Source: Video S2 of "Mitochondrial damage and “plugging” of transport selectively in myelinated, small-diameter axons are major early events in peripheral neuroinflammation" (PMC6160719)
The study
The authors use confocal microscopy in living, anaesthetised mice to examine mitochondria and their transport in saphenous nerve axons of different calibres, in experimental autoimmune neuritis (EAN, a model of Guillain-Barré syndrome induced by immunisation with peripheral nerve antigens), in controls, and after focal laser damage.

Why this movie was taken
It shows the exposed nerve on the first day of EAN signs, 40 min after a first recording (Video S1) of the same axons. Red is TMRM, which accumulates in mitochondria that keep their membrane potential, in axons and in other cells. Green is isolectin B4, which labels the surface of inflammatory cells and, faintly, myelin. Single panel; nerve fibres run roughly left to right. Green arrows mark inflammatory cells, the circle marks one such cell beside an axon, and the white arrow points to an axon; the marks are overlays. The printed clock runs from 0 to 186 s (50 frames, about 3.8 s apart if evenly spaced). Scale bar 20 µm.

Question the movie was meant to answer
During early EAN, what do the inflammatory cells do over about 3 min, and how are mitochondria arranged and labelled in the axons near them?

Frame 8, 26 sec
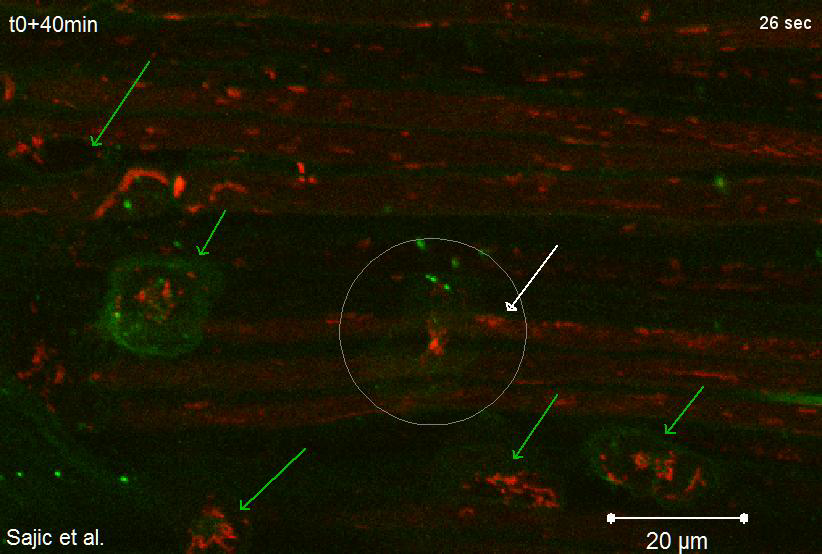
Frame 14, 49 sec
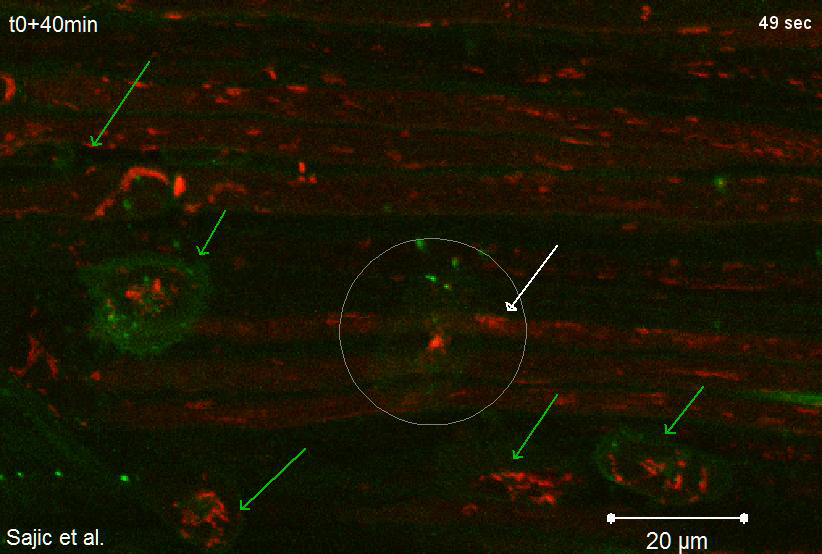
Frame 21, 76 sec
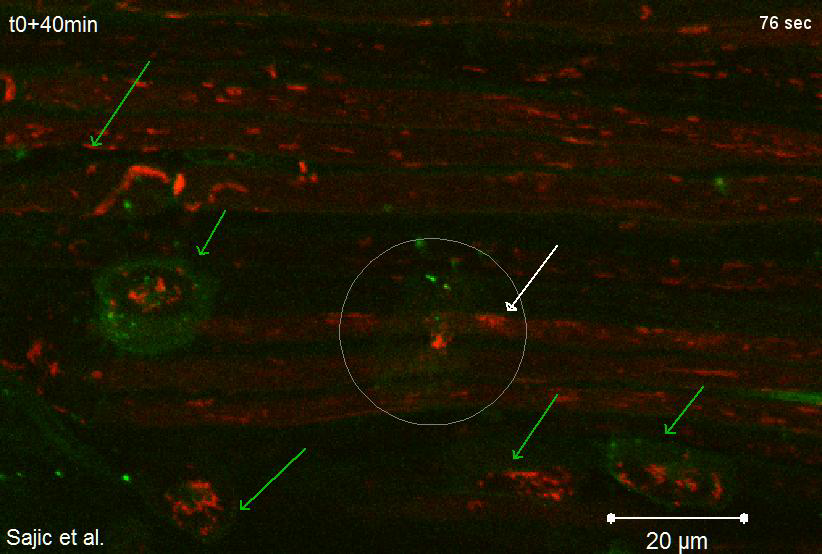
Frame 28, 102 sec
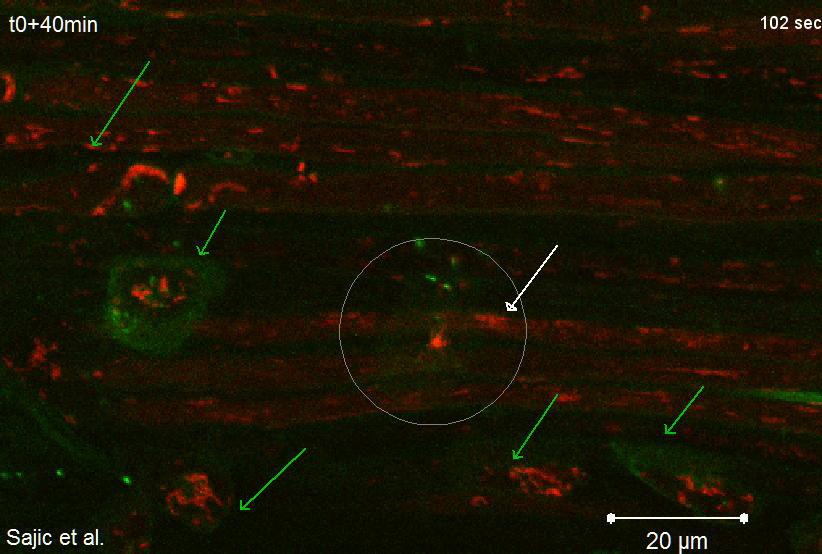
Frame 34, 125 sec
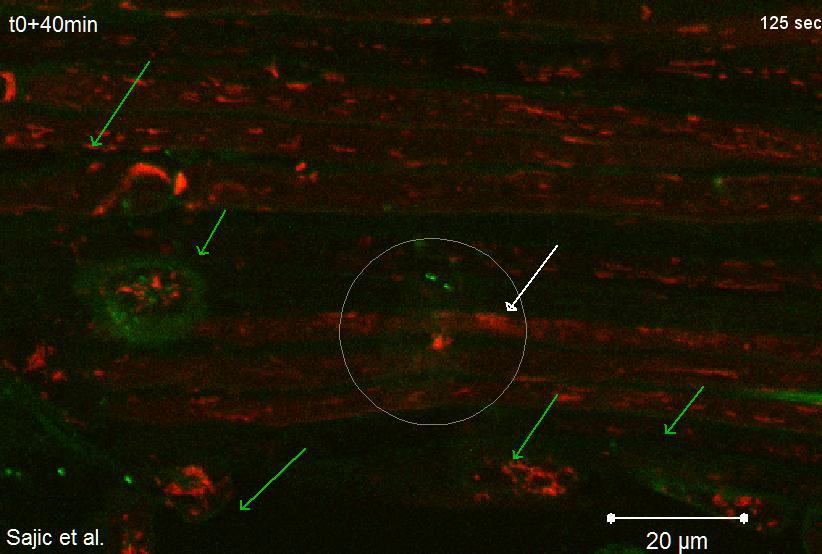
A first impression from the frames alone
Protrusion and retraction look rhythmic, with a period near 75-80 s, and the two margins move in antiphase. Seen: the far margin is retracted near 26 s, extended near 57-60 s, retracted near 102 s, extended near 136 s and retracted again by about 175-186 s. By eye the swing is 4-5 µm. The facing margin tends to move the opposite way, while the mitochondria stay near the centre. The notes call this recurrent probing, but the spacing is more regular than random probing would need. Known: actomyosin and Rho/calcium feedback can make cell cortices oscillate. Inference: this cell may run a cortical oscillator while held beside an axon, sampling the same spot repeatedly. Only about two cycles are recorded, so chance remains possible.

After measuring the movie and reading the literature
Immune cell in inflamed nerve sways every 80 seconds
In a living mouse's inflamed nerve, one stationary macrophage-like immune cell, of four measured, pushed out a bulge first at one end and then at the other, each full swing taking about 80 seconds, for a little over two cycles.

On the first day of experimental autoimmune neuritis, a rounded, lectin-labelled inflammatory cell, macrophage-like in the authors' description, sits between nerve fibres. It does not crawl away during three minutes. Instead its upper part leans right, left, right, left and right again.

The first reader's timing is right. After drift correction and outline segmentation, the left arm is longest at about 57 and 138 s and the right arm at about 23 and 99 s. Half-cycles last 36, 41 and 41 s. As one arm extends the other retracts, with correlation about -0.9 and no lag in tip positions. Projected area barely changes: the cell shifts sideways and does not swell and shrink. The poles stay at fixed angles, with no visible circulating wave.

Imaging motion does not explain it. The Schwann-cell arc, axon mitochondria and green wedge do not follow the rhythm, yet the same measure detects an 80-s swing when one is added. Two other landmark boxes were less clean, one probably because a cell entered it. Smooth random traces fit a sine this well in at most 1% of runs even when the best of five is chosen, and give such even half-cycles in 0.8%.

The limits are plain. This is one cell of four measured, about 2.2 cycles, in one plane. One neighbour has a similar fitted period but irregular half-cycles of 15-53 s; the other two show slow trends. Video S1 has no comparable cell, and S3 and S4 lack the lectin channel. A lasting clock is therefore untested, as is any cortical, Rho or calcium cause.

Two parts of the first reading fail. The mitochondria sway with the body by about 0.9 µm. And sampling of the arrowed axon is not shown: the active tips lie some 6-8 µm from its line, and the part level with it moves least.

The best explanation is that an arrested amoeboid cell has two competing fronts that alternate. The main rival is a short run of excitable protrusions whose competition gives antiphase without a clock.

The source paper says only that such cells moved between fibres; Fig. 1 shows a still of this cell and neither Fig. 1 nor Fig. 2 plots shape dynamics. Rhythmic leukocyte shape change is known: running T cells cycle about every 100 s in matrix, and neutrophils every 8-30 s. What remains new is a single case in living nerve with alternating opposite poles. Recording many arrested cells for 15 minutes would decide it.

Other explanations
1. Short run of alternating excitable protrusions without a clock: about 40%, not separable at 2.2 cycles. For: competition between fronts alone gives antiphase; 3 other cells lack regularity. Against: even half-cycles, 0.8% of surrogates.
2. Passive squeezing by fibres or unseen cells: about 10%. For: the mitochondria move with the body; in S1 other cells push past a cell at this place. Against: no visible neighbour at the tips; axons stay still while the outline changes shape.
3. Tissue motion, breathing or focus: under 3%. Drift is slow and monotonic; landmarks are still and would have shown a 1.2 µm swing. Two weaker landmarks were not clean.
4. Repeated sampling of the arrowed axon: about 5%, unsupported. Tips at y = 275-287 px, axon at y = 329 px, about 6-8 µm away; the body level with the axon swings least.
5. Coupling to the bottom-mid cell (r=-0.75): weak and post hoc; its half-cycles are irregular, 15-53 s.

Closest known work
Nearest opened: PMC9090490 (passages). T cells in 3D matrix oscillate in shape about every 100 s while running; stopped cells show centroid and reaching oscillations with long autocorrelation. Same: leukocyte, similar time scale, shape rhythm. Differs: T cell, in vitro, front-rear cycle. Left as new: one macrophage-like cell in living inflamed nerve with two opposite poles alternating in antiphase.
PMC5904302 (review, passages): neutrophil shape oscillations at 8 s and 20-30 s; myosin- and Rho-linked pulses often over 1 min; suspended-fibroblast shape oscillations. The primary papers it cites were not opened.
PMC9395190 (passages): fibroblasts in matrix, contraction cycles of about 5-8 min at both sides of the nucleus, zero lag in non-migrating cells. Differs: slower and in phase.
PMC7380942 (one passage): Rac1/RhoA network model; candidate mechanism only.
Abstracts only, not opened: PMC3310873, PMC2920832 (alternating Dictyostelium pseudopods); PMC10150694 (competing neutrophil fronts); PMC13279283 (Rac-Rho long-range activation).
Searches for macrophage oscillation in nerve or intravital settings found no match; the search covers titles and abstracts of open papers only.

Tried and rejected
Phase-correlation registration gave near-zero or 2-px-stepped shifts and was replaced by normalised correlation on blurred axon patches. First segmentation cut off the cell's top. Tissue drift or focus rejected by landmarks, with an injected-motion positive control. Travelling wave around the rim not seen. Size pulsation rejected. Mitochondria fixed at the centre rejected. Probing of the arrowed axon not supported. The same rhythm in three other cells not found: one weak irregular candidate, two trend-dominated. A last literature search was refused.

